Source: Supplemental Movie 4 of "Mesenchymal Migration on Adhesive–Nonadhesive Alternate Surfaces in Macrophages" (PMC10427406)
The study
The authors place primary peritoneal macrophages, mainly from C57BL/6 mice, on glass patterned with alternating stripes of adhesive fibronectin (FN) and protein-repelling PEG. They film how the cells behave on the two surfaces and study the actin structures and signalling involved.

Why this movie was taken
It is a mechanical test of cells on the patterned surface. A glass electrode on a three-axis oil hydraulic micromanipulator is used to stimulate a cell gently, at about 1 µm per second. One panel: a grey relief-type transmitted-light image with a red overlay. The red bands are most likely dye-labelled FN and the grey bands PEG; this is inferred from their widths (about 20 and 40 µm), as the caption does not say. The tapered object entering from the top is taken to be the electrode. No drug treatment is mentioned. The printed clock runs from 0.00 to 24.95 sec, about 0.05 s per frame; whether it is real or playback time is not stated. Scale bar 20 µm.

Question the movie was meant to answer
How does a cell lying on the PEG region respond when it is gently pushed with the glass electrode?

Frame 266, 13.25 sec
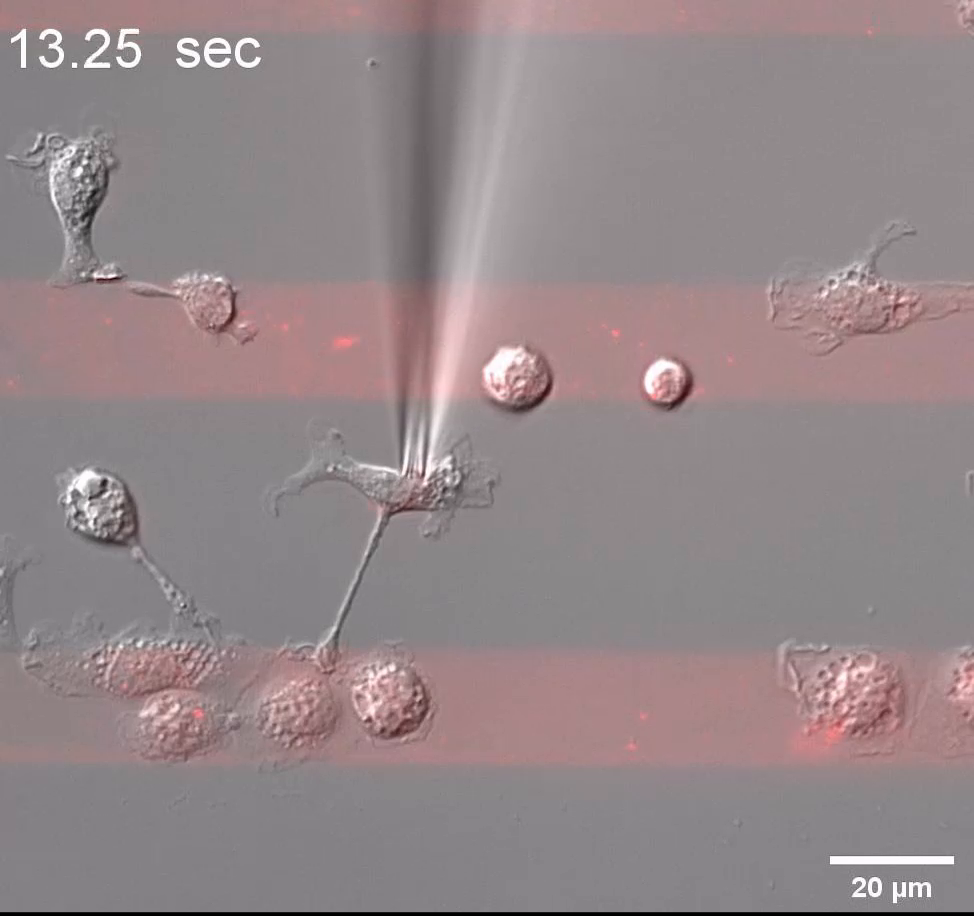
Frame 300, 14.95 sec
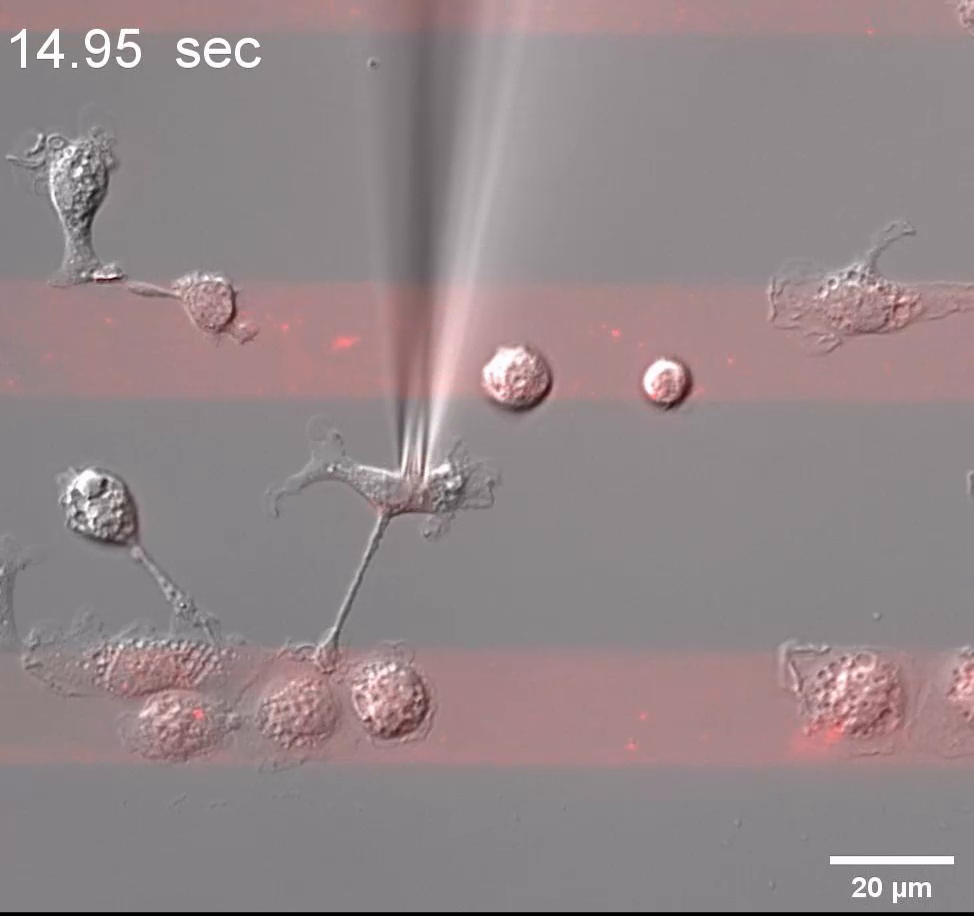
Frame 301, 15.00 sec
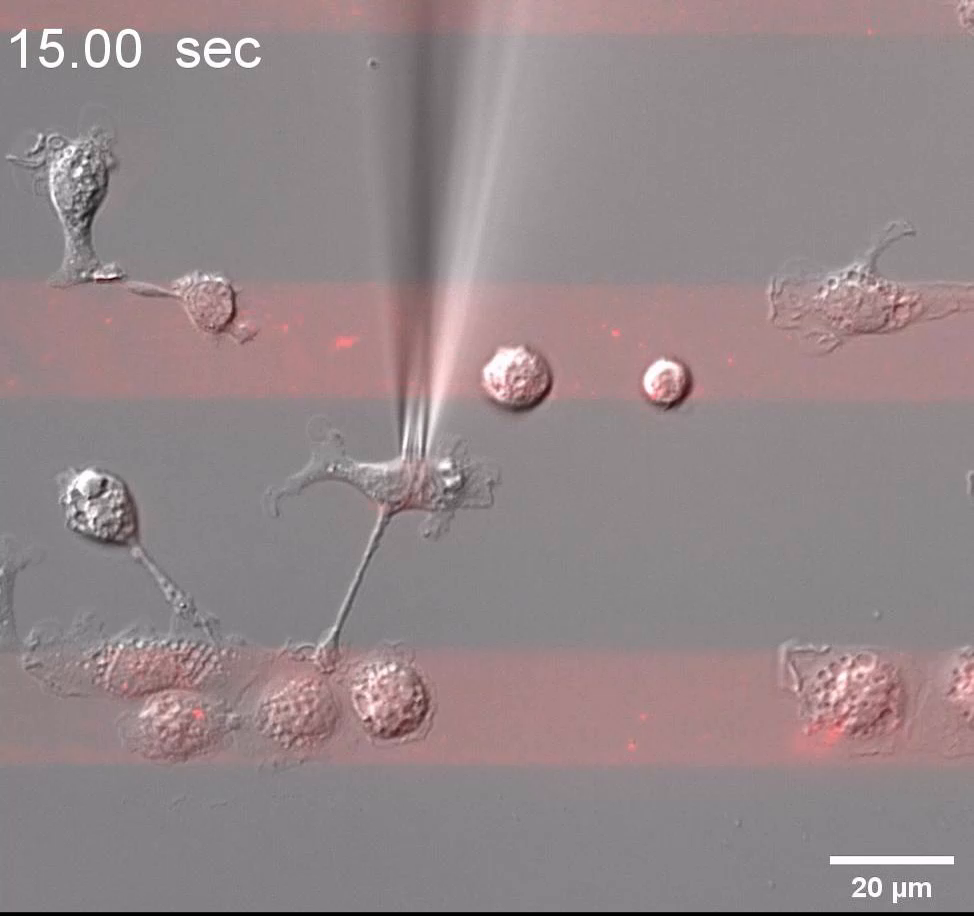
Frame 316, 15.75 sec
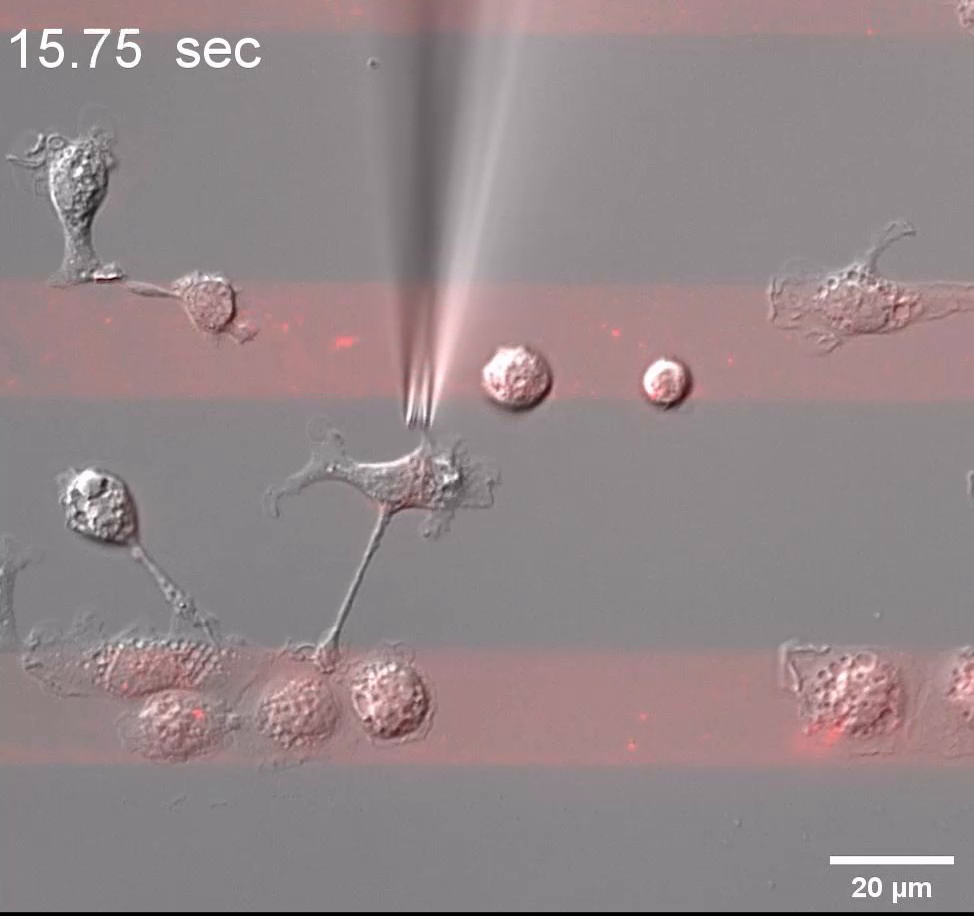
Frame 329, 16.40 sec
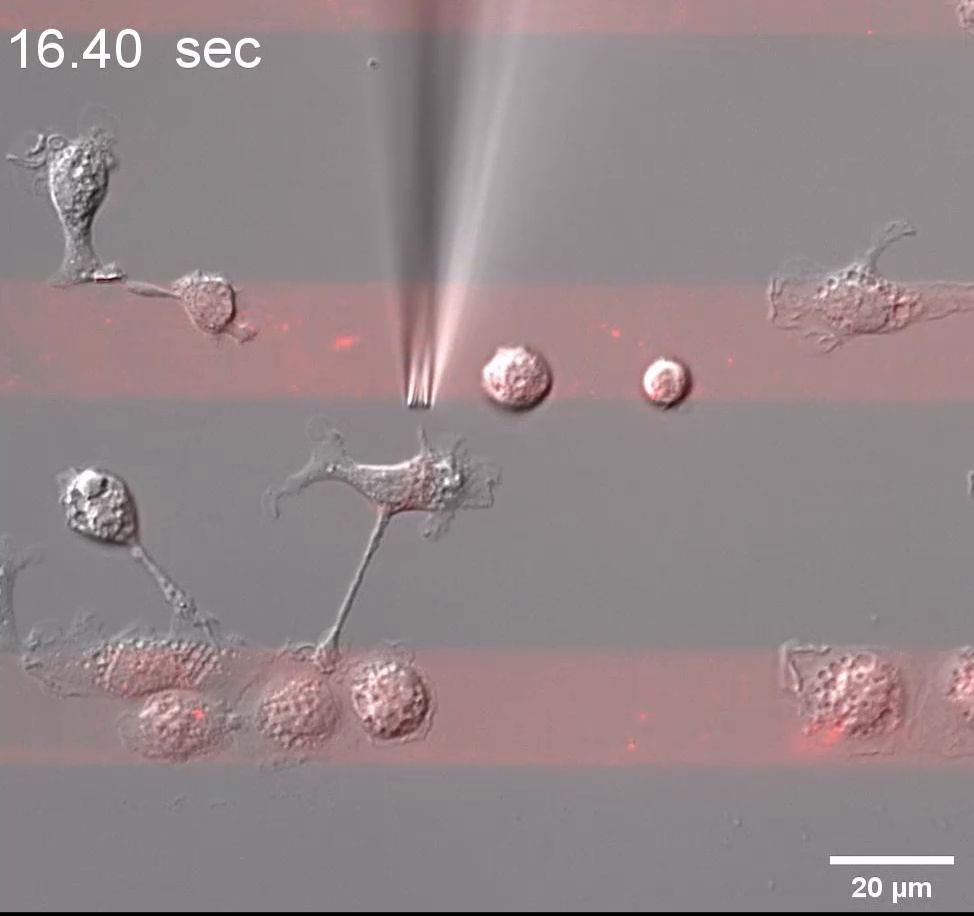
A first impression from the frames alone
The stalk shortens under the push without bowing, which suggests it was under tension and that something on the PEG side pulls against it. In the frames, the stalk's top moves about 0.6 µm toward the foot at the deepest push and recovers on release, yet the roughly 25 µm stalk stays straight (values from the notes). By simple geometry, an inextensible thread whose ends approach by 0.6 µm over 25 µm should bow sideways by roughly 2.4 µm, which would be visible here. I infer that the stalk itself became shorter, as a pre-stretched cable would. A cable already pulling the body toward FN before the push needs an opposing anchor, and the only candidates seen are the body and ruffled sheets on PEG. This force-balance argument supports PEG-side grip more directly than the push itself does. It fails if the stalk is a stiff strut, a fluid membrane tube that takes up slack, or bows out of the focal plane.

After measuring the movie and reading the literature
Macrophage tail stays straight when cell is pushed
When a glass needle pushes a macrophage towards its anchored foot, the body edge moves about 0.7 µm while the thin tail stays straight and seems to shorten by only about 0.2 µm, a change near the movie's noise that does not show whether the tail was under tension.

The test that mattered most weakened the claim. A glass needle pushes one macrophage on PEG towards the foot of its tail on fibronectin (FN). The first reader saw the tail shorten by 0.6 µm without bowing and inferred that it was stretched beforehand and held by grip on PEG. This is one cell and one deep push (1 of 1). No other movie opened contains a push (0 of 2).

What is seen: the tail stays straight in plane. Its mid-bow changes by about 0.4 px (0.06 µm), and a synthetic 2 px bow is detected. The 0.6-0.7 µm is movement of the body's lower margin, which rides over the tail's root: 4.2-4.8 px with the margin in the window, 1.5-2 px on the shaft just below. The shaft itself shortens by 1.2-1.4 px, about 0.2 µm or 1%, graded along its length. A synthetic margin-only push gives almost none of this (0.00-0.04 px).

What speaks against it: the video refreshes every 50 frames. The rise inside the push block is 1.07 px, but a block with no contact drifts by 0.72 px. The whole fall of 1.18 px sits on refresh frame 301, and in frame 300 the margin is already returning while the shaft is not. Needle release happens in those same frames, so a true recoil and a codec correction cannot be told apart. The first light contact and the late pull are within the spread. I put a real shaft shortening at 70-75%.

The cause is untested. A thread that cannot shorten would bow about 1.3 µm, so either the shaft was compressed, or it hardly shortened, or it bowed out of focus. Pre-tension would allow compression; so would a clamped rod of this thickness, which tolerates about 0.6-1.2% (inference), or a tail resting on PEG, as the electron micrographs suggest. In Movie 1, one tail with its bulb off FN stays straight at 95 and 100 min, so straightness does not need a foot on FN. For tension, one cell in Movie 3 is back on FN five minutes after its front shrinks.

The paper prints this push as Fig. S3B, concludes that the cell adheres, and argues for podosome grip and pulling force; it does not measure the tail. The nearest paper opened, on axon rest tension (PMC5660205), already reads straightening of a thin process as tension. What is new is one macrophage tail that did not bow under one small push.

Verdict: straightness confirmed, amount corrected, pre-tension about 40% and not shown. Laser cutting, z-stacks and uncompressed frames are needed.

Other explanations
1. Pre-stretched cable pulling against a PEG-side anchor (first reader). For: graded shortening without bow; in M3 1 cell on two FN legs is back on FN one 5-min interval after its front lamella shrinks. Against: the shortening is a third of that claimed and near artefact level; straightness is not specific to tension. About 40%.

2. Stiff strut without pre-tension. For: a uniform elastic rod of radius 0.5-0.7 µm, length 20 µm, clamped ends, buckles only above about 0.6-1.2% strain (inference; radius read from DIC, blur included); in M1 1 tail with its bulb off FN stays straight. Against: hinged ends lower that limit fourfold. About 20%.

3. Shaft pinned to PEG, so it cannot bow. For: SEM panels show a cell and its tail lying close on the surface; the detached tail in M1 holds its place for at least one interval. Against: contact is not visible here; mid-shaft appears to shift about 1 px. About 20%.

4. No true shaft shortening: compression or tracking error, the body margin sliding over a nearly unmoving tail. For: the fall coincides with refresh frame 301 and a no-contact block drifts by 0.72 px. Against: the push block has the largest change (1.07 px), needle release falls in the same frames, and the rise follows needle steps. About 25-30%; overlaps with 2 and 3.

5. Fluid tube or reservoir taking up slack. Against: landmarks move with a graded profile, if real. About 10%.

6. Bow out of focus. Mid-shaft contrast is about 5% lower at 251-299, but the steps fall on refreshes and it recurs without a push. Not excluded, about 5%.

The figures for 1, 2, 3, 5 and 6 are for why the shaft does not bow.

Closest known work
Nearest opened: PMC5660205 (passages). Drosophila axons keep actomyosin rest tension; returned quickly from a 15-25% stretch they first buckle, then contract straight within 5 min. Same: straightness and shortening of a thin process read as tension. Differs: neurons, large strain, buckling seen, drugs used.
PMC10427406 (source, opened): same cell and movie; PEG adhesion from immobility and podosomes; no tail analysis.
PMC5478281 (opened, passages): axon tension by force probe (906 pN in its example). Differs: neurons, calibrated force.
PMC8230032 (abstract only): neutrophil tethers about 20 µm long; lead for the tube rival.
PMC8391736 (abstract only): inward-curved actin arcs and tension on micropatterns; lead.
Left as new: only that one macrophage tail on PEG did not bow under one small push. Searches found no matching macrophage experiment, in a title-and-abstract search only.

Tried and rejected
- Junction patch as shaft movement (4.4 px): rejected; the value falls to 1.5-2 px once windows clear the body margin.
- My first reading, nearly all shortening in the top 1.6 µm: the same window effect; the corrected profile is graded.
- Leakage of margin motion into shaft windows: tested with a synthetic margin-only push, 0.00-0.04 px, rejected.
- Codec artefact: tested, not excluded.
- First light contact as a repeat: not clear.
- Late pull as proof of two-way elasticity: withdrawn, about 0.5 px is within the spread.
- Sideways bow: not found, although a synthetic 2 px bow is recovered.
- Contrast as a sign of vertical bow: not specific.
- Optical flow in empty background: meaningless there.
- Unpushed left stalk: weak control, lateral track failed at its body end.
- M1 detachment as a natural cut: 5-min sampling cannot show recoil.

